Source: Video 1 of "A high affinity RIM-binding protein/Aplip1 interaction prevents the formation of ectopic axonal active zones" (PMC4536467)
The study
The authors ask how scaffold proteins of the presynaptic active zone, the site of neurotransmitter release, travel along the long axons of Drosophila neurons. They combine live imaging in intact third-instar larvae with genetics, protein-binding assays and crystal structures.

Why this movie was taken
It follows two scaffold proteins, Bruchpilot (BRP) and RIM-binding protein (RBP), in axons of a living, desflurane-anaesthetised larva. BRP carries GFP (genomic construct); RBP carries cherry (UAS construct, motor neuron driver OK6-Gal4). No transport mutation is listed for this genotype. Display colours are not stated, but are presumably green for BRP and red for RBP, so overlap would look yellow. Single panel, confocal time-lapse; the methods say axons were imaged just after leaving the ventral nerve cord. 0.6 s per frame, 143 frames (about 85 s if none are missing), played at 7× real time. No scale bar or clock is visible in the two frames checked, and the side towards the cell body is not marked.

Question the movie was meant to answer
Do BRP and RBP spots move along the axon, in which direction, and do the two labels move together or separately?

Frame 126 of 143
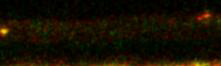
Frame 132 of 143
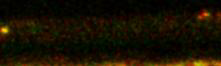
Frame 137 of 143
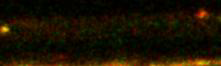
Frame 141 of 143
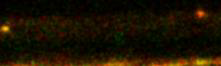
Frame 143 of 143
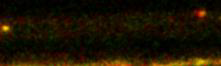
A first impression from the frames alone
A long-parked scaffold punctum slides backward onto a carrier that had waited beside it for about 20 s. Frames: the RBP-rich punctum stays in place until about frame 133, then moves toward the carrier by roughly its own apparent width. The brightest punctum shifts slightly the other way, so the spacing between the two large puncta falls to its lowest of the movie. The faint parked spot behind the pair does not follow either. The combined spot keeps roughly the RBP-rich punctum's lateral position, not the carrier's, which favours real sliding over dimming of one spot and brightening of the other. The slide is several times slower than the carrier's fast run. Inference: the approach may have been triggered by the encounter (docking, coalescence, or shared or opposing motors), or it may be chance slackening of a tether. If encounters do this, small scaffold packages could be added to larger ones in transit. One event cannot separate these options.

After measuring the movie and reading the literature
Parked scaffold spot slides back onto waiting carrier
In one event in one fly larva's nerve, a large parked clump of synapse-building proteins slid about 0.6-0.7 µm in roughly five seconds until it overlapped a small transport package that had stopped beside it about 20 seconds earlier, but whether the package caused the slide is untested.

Whether the carrier caused the slide cannot be tested here: there is one event, no same-axon marker, and about 3 s of film after overlap. The one partial control, the other bright parked spot, also shifted without a resolved neighbour.

Motor axons carry the scaffold proteins BRP and RBP as spots, some running and some parked. In this movie a small double-labelled carrier moves away from the left edge, pauses several times and stops beside an RBP-rich punctum near the right edge at about frame 100. About 20 s later the punctum slides back onto the carrier's position.

The slide itself, 1 of 1 event, is real. The distance from the punctum to the left parked spot was steady at about 202.3 px until frame 132 and 195.9 px in frames 139-143, a drop of about eight standard deviations. At about 0.1 µm per pixel, inferred from Fig 2A, that is 0.66 µm at about 0.12 µm/s. The left spot, a faint spot 35 px to the left and the bundle below drifted the opposite way. Two-spot fits show the carrier staying near x=200 as the punctum approaches; a model in which two fixed spots trade brightness is five to six times worse than a free fit at the end.

Several measurements hold the reading back. The left parked spot moved left by about 5 px in frames 1-12, 2-4 px of it relative to other references, though it lies at the frame edge. The right punctum jumped about 2 px at frame 14, long before the carrier arrived. The merged spot steps back about 1 px in the last frame. Its brightness (908 ± 79) only weakly exceeds the punctum alone (776 ± 103), so the carrier's continued presence is not proven. The carrier's line lies about 0.3 µm beside the punctum's, so neighbouring axons remain possible. I favour spontaneous repositioning (about 65%) over encounter-driven coalescence (about 22%).

Neither of the 2 other movies offers a fair repeat. In the passages read, the paper describes this video only as anterograde co-transport, says spots move both ways, and Fig 2A ends before the encounter. The nearest opened paper shows active-zone vesicles pausing where others are parked; left as new is one parked punctum moving onto the newcomer. Two key worm papers could not be read. The authors imaged for 10 min, so the longer recordings would be the place to count.

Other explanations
1. Encounter-promoted sticking or coalescence (about 22%). For: 20 s side by side, movement toward the carrier, arrest at its position. Against: 1 event; about 3 s of overlap before the movie ends; no joint movement seen; 20 s delay; a parked spot without a resolved neighbour also shifts; frame 143 moves back about 1 px.
2. Shared local signal or tether, or any other cause (about 8%); untested.
3. Artefact (about 5% together): brightness swap between fixed spots is rejected by residual ratios of 3.7-5.8 from frame 137; drift or stretch is rejected because references to the left and below move the other way.
Open alongside all of these: whether the two are in one axon. The carrier's final line is at y about 19 and the punctum at about 16, roughly 0.3 µm apart; the earlier slope of the carrier's path points toward the punctum. In separate axons, the overlap would be a crossing and rival 1 would fall. Also open: whether the carrier is still there after frame 139; brightness (908 ± 79 against 776 ± 103) favours it only weakly.

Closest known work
Nearest opened: PMC3103415 (Bury and Sabo 2011, passages read). In cultured neurons, Piccolo-Bassoon transport vesicles paused at 83.3% of encounters (n = 30) with sites holding another such vesicle, against 42.5% (n = 40) without; for the pairing of these vesicles with synaptic vesicle carriers the authors favour a common local signal. Same: moving active-zone cargo stops where other such cargo is parked. Left as new: a parked punctum then moving onto the newcomer, followed at 0.6 s in a living larva, in 1 event.
PMC4536467 (source, passages read): BRP/RBP transport both ways and stationary puncta; no encounter found.
PMC4705540 (passages read): fusion and fission between stationary and moving mitochondria in Drosophila larval axons; same geometry, different organelle.
PMC10527734 (review, passages read): packets and aggregates of presynaptic precursors; no such slide in the passages.
Not opened: Klassen 2010 (PMC3168544, unavailable) and Wu 2013 (not found), both on aggregation, capture and dissociation of presynaptic cargo; either may hold comparable events.

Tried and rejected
Field drift or stretch (rejected by references). Fixed spots trading brightness (rejected from frame 137). Repeated frames (none). Red-green ratio to follow mixing (dropped because of chroma block edges). Repeats in Videos 2 and 3 (0 of 2, no fair chance). Integrated brightness as proof of merger (overlapping ranges). The first reader's claim that the brightest punctum shifts the other way: this is field drift, not an approach. My own earlier claim that the right punctum never shifted before the slide: withdrawn, it jumped about 2 px at frame 14.

